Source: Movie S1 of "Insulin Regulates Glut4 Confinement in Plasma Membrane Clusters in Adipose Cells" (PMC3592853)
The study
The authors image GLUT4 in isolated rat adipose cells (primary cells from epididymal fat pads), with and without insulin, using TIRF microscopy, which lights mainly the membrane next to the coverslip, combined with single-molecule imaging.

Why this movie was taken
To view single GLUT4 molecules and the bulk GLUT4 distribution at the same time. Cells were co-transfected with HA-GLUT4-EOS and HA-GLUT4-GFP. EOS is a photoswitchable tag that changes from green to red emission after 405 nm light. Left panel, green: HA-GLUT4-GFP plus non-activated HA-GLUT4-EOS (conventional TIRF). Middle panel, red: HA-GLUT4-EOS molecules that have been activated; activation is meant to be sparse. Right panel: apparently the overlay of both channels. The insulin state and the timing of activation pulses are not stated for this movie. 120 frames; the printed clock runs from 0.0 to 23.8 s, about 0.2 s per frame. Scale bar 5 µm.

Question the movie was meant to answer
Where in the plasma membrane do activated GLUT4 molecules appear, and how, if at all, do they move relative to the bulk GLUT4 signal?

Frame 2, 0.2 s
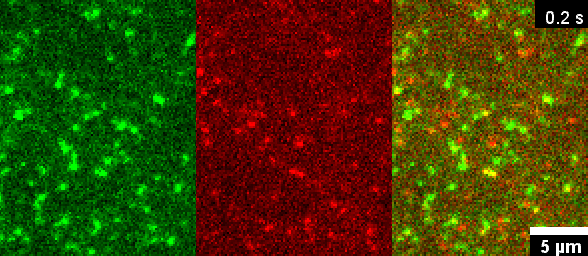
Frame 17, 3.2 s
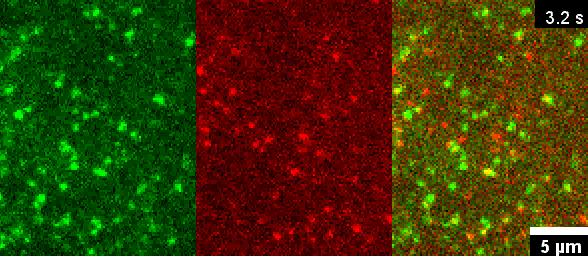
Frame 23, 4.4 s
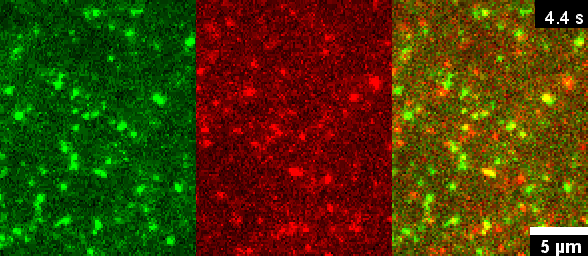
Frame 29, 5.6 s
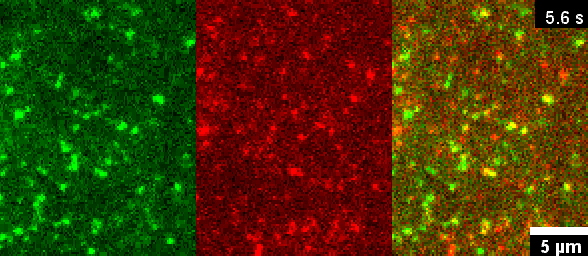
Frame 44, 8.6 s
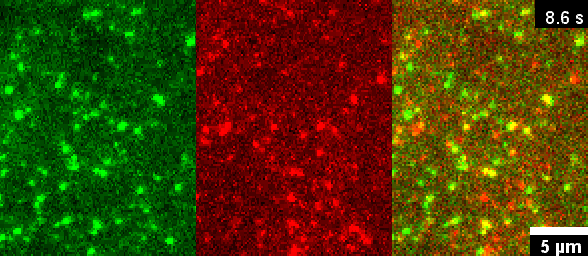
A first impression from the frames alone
Off-cluster activated GLUT4 signal shifts for about 2 s, then is held at one spot for about 11 s before vanishing. Notes 2, 3 and 9 probably describe parts of one trajectory. The activated signal between puncta appears with the first batch and shifts by roughly half a micrometre or more in the first 2 s. From about 2.6 s it recurs within about 0.1 to 0.2 µm of one point in nearly every sampled frame until 13.6 s. It is gone by 14.0 s and is not seen there afterwards. No obvious bulk punctum lies beneath it. If this is one molecule, a mobile dispersed GLUT4 became immobilised at a site with no visible cluster, which is a behavioural switch and not two fixed populations. Long life followed by abrupt loss fits one or few EOS molecules. The early signal is broad, so overlapping emitters that bleached down to one stationary survivor remain a serious alternative.

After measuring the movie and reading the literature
Drifting glucose transporter stops where no cluster shows
In one event in one movie, a fluorescent spot, probably one or two glucose transporter molecules, wandered in the fat-cell membrane for two seconds, then stayed fixed for about eleven seconds where no transporter cluster could be detected, and vanished in a single frame.

Adipose cells keep GLUT4 at the surface in two forms: bright stationary clusters, and dispersed molecules that wander. The source paper says a wandering molecule can be caught by an existing cluster, and that confinement happens only at clusters visible in TIRF. The finding asks whether a wandering molecule can stop where there is no cluster.

The decisive tests, sparser activation, unclipped intensities and a clathrin marker, cannot be run on these movies, and the switch did not repeat in the two other two-channel movies measured. What follows is one event in one of three movies.

The observation holds. One activated spot is present from frame 2 to 69, missing only in frames 33 and 63. For 2 s it moves in steps of 0.1-0.5 µm, starting 0.68 µm from where it ends. From about frame 11 it stays close to one point, within 0.17 µm once settled, until it disappears between 13.6 and 13.8 s. Drift is negligible. The final position is nearly empty during frames 2-9, and one moving source fits those frames better than up to three fixed blinking sources. Chance replacement by a nearby fixed emitter is expected about 0.05 times in the movie if appearances are evenly spread, and brightness does not change at the stop.

Averaged green signal at the site is 375 against -26+-305 for cluster-free membrane; the dimmest control puncta give about 2,000. The nearest punctum is 1.2 µm away. A very dim cluster remains possible.

The interpretation needs trimming. The spot drops to roughly half its brightness at frame 23, well after it stopped, so it first carried more than one fluorescent unit. Methods name tdEOS, a tandem dimer, but quote mutations that I recall as the monomer's, so this may or may not mean two GLUT4 molecules. A second red spot merges with the target just as it stops, so identity may have been swapped. A small vesicle docking under the membrane is a real rival; the lack of green along the path weakens it only a little. What held the particle is untested.

Long off-cluster dwells are frequent here, 20 of 57 at 18 sites, yet dwells still favour clusters (65% against 30% at random). They also occur at two sites in Movie S6 but in 0 of 9 tracks in S5. None of these has a resolved approach.

The paper denies confinement off visible clusters, though its FPALM rule would label any spot occupied for over 30 frames a cluster. Temporary arrest is known for other membrane proteins (abstracts). I judge this a real single event, a new case of a known kind, with mechanism undetermined.

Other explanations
1. The mover vanishes and a fixed emitter lights up beside it (about 10%). Spontaneous static appearances away from pulses are 9.3e-4 /µm2/frame, giving P 0.0022 per track and about 0.05 expected over 25 mobile tracks. This assumes appearances spread evenly over the field; local hot spots would raise it. Equal brightness before and after lowers it.
2. Identity swap with the second red spot near frames 10-12 (about 10-15%). Not resolved; a mobile emitter still becomes fixed.
3. Several fixed blinking emitters: disfavoured by BIC, and the final site is empty or nearly so early; under 5%.
4. A small vesicle under the membrane docks (about 20-25%). For: starts brighter than one unit; slower than the paper's D of 0.07-0.16. Against: no green along the path (a weak test with noise of 384). The activation mode of this movie is not stated.
5. A cluster too dim to see or a nascent endocytic pit: cannot be excluded, and would be a cause of the arrest.
6. Drift, focus or splice: excluded.

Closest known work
Nearest opened: PMC3592853 (source), same probe and the same free-to-confined switch, but at a visible cluster. What is left as new is one switch at a site with no detectable cluster.
PMC10600063 (opened, keyword passages only): review; stationary clusters versus diffusing monomers; no off-cluster arrest in those passages.
PMC5691105 (abstract only): prion protein and Thy1 show immobilisation for a few seconds; same kind, different proteins.
PMC5057110 (abstract only): CD93 transiently trapped in short-lived cages; same kind.
PMC7060040 (abstract only): KRas immobile state in ~70 nm domains; same kind.
PMC3427691 and PMC2912357 (earlier GLUT4 cluster and quantum-dot papers): tried, not in the open collection, so a prior report there is not excluded.

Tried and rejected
A second automatic switch candidate (frames 51-120, x 152, y 245) was rejected on viewing: too crowded. The two S6 off-cluster sites show no clear moving approach. A check position statistics used a wrong column and were replaced by a check. The first terminal step size (median 891) included tracking breaks without real loss and was replaced by clean steps. The second red spot as cause of the arrest: one coincidence cannot test it.

